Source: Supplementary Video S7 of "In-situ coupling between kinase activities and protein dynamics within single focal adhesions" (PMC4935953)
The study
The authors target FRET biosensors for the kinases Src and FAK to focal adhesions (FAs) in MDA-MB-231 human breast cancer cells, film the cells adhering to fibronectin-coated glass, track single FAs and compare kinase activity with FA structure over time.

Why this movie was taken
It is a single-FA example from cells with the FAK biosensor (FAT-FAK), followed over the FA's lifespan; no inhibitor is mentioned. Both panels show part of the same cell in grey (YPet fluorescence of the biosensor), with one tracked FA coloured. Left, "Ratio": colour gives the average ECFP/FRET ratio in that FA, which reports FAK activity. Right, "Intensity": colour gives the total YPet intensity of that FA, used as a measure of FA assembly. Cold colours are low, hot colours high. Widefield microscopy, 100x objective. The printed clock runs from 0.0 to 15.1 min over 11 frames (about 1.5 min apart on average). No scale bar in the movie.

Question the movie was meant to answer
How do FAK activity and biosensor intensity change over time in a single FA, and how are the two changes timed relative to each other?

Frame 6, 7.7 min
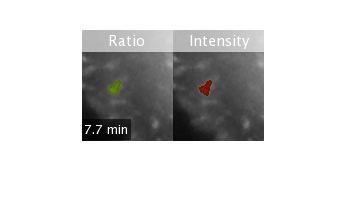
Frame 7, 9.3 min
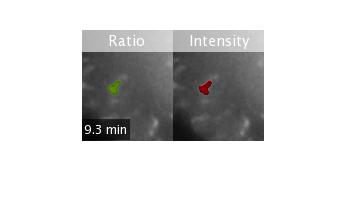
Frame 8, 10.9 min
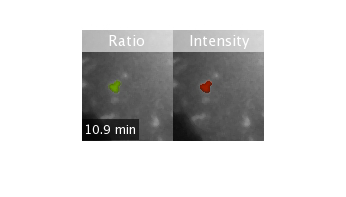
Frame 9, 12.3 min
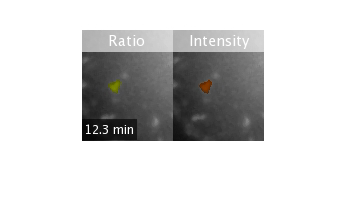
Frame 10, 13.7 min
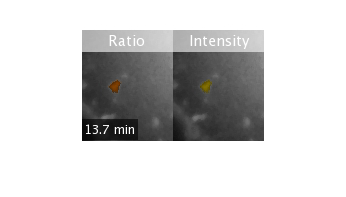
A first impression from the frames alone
FAK activity plateaus through the assembly peak, then accelerates during loss. Frames show: the ratio is nearly level from 7.7 to 10.9 min while YPet peaks and starts to fall, then rises in increasing colour steps to 15.1 min. A gradual bleaching drift would not readily produce a pause followed by acceleration. Inference: a second activation phase may begin only after the structure starts to loosen, so high activity would be a consequence or amplifier of disassembly rather than its trigger. Established knowledge: FAK-Src signalling promotes adhesion turnover in other cells (PMC2270904), which makes positive feedback plausible. One adhesion cannot show cause.

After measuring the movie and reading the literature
Kinase signal pauses, then climbs as adhesion fades
In one tracked cell adhesion the FAK signal rises early, pauses while the adhesion is at its brightest, then climbs steeply while it fades, but the paper already plots this curve and none of its other movies ties the late climb to disassembly.

The decisive tests cannot be run here: the ratio of the surrounding cell is not shown, raw traces are not available, and there is one FAK lifespan movie. The claim therefore stays at one adhesion.

In that adhesion the pixel observation holds. The FAK ratio starts to rise at 3.0 min, is level from 7.7 to 10.9 min and then climbs to its maximum in the last frame, while YPet peaks at 9.3 min and declines. One break fits several times better than a line. The break lies near 12.3 min rather than 10.9, however, and the rise from 10.9 to 12.3 min is no steeper than the early one. The acceleration rests on two sampling intervals. Focus was stable.

The proposed meaning, that loss starts a second FAK wave, is not supported. A quarter to a third of the displayed increase came before any loss. Pauses or dips also occur during growth in three of three other example adhesions, one FAK and two Src. In the other FAK adhesion that loses YPet without drug (S6), the ratio rose in none of five loss steps; it fell in three and was off scale in two. There, ratio and intensity steps rise and fall together.

The best reading is that FAK activity in single adhesions changes in irregular steps, as the authors state, and that one step fell during loss here. This is inference. Some results do not help it: the last step is the largest in this track, and two of the three comparisons are for another kinase. Nor is the authors' view, FAK as trigger, settled by these movies. PF228 prolonged YPet growth in 10 adhesions of one cell, yet the S6 adhesion still began to lose YPet under drug with the ratio at the bottom of the scale.

The main untested rival is a change in the surrounding cell. About two thirds of the mask's light is estimated to be background, and in the S3 cell the surround ratio exceeds the adhesion ratio in all ten frames measured. Simple dilution is less likely because the adhesion-specific fraction barely changed, although contrast and ratio do correlate negatively.

The paper already plots the pattern: Fig. 5e has the same shoulder and late climb, undiscussed in the text and drawn as one arrow in Fig. 5f. A 2025 study, PMC12494029, reports FAK rising after force and adhesion area have peaked, and FAK-force oscillations. What remains as new is small: the shoulder was not remarked on, and the paper's delay for this adhesion would be about 6 min or zero depending on whether the dip at 9.3 min counts as the preceding minimum (inference).

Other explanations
1. Loss-triggered second FAK wave (first reader), about 0.08. For: order in this 1 adhesion. Against: rise before loss; pauses in growing adhesions; in S6 the FAK ratio rose in 0 of 5 pre-drug loss steps (3 down, 2 clipped, so a rise there would be hidden). Required test not available: fast inhibitor at the YPet peak in many adhesions. 
2. Change in the surrounding cell seen through the mask, about 0.2, untested. For: only 0.31-0.34 of mask light is adhesion-specific by display grey from 7.7 min on; in the S3 cell the surround ratio is higher than at adhesions in 10 of 10 frames measured; whole-cell ratio rises in spreading with a step near 55 min (Fig. 2c). Against: that is another cell, and this cell's surround ratio is not shown. 
3. Dilution by background as the adhesion fades, about 0.05. For: contrast falls 41 to 32 and correlates negatively with ratio, r = -0.72. Against: adhesion-specific fraction 0.341 at 9.3 and 0.333 at 15.1 min; display scaling unknown. 
4. Bleaching, focus, display, about 0.05. For: colours may be smoothed. Against: flat whole-cell YPet in a control cell (ECFP bleaching not plotted), stable sharpness, same shape in Fig. 5e. 
5. FAK as the trigger of loss (authors' reading): not settled here. For: PF228 raises the rising share of YPet from 34 to 70% (10 FAs, 1 cell). Against: in S6 under PF228, 1 adhesion starts losing YPet after 49.2 min (1.0 to 0.75 by 54.4 min) with the ratio at the bottom of the scale (clipped, so small rises are hidden).

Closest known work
PMC4935953 (source, opened): same adhesion, same curve; what is left is only that the shoulder is not discussed. PMC12494029 (2025, opened, passages): FA-targeted FAK sensor with micropillar force; FAK stays low, then rises steadily after force and FA area peak; FAK and force oscillate with about 5-min force periodicity. Same: late FAK rise after the structural peak, oscillation. Different: force measured and proposed as driver, no claim of a loss-triggered wave. PMC2270904 (abstract only): FAK/Src-dependent SLK in turnover, no single-adhesion timing in the abstract. PMC2934852 (abstract only): hyperphosphorylated FAK leaves adhesions after pervanadate.

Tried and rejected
Linear and quadratic drift against one break: break wins but rests on the last 2 intervals. Focus change: none. Dilution: specific fraction almost constant, although contrast and ratio correlate at r = -0.72. Smoothing check: displayed intensity turns once, area x brightness five times; suggestive only, because brightness may be rescaled per frame. S3 pixel correlation of local brightness with hue was weak and changed sign, so only adhesion-versus-surround medians are used. S6 step test: ratio and intensity steps correlate positively before drug (Spearman 0.60, p = 0.02, one adhesion), the opposite of a loss-driven rise; levels do not correlate (0.26, p = 0.35). S6 limits: ratio clipped red in frames 1-3, clipped blue from frame 16. Corrected from the first version: S6 was described too loosely, and its loss under PF228 was not mentioned. Searches found no loss-triggered second FAK wave.

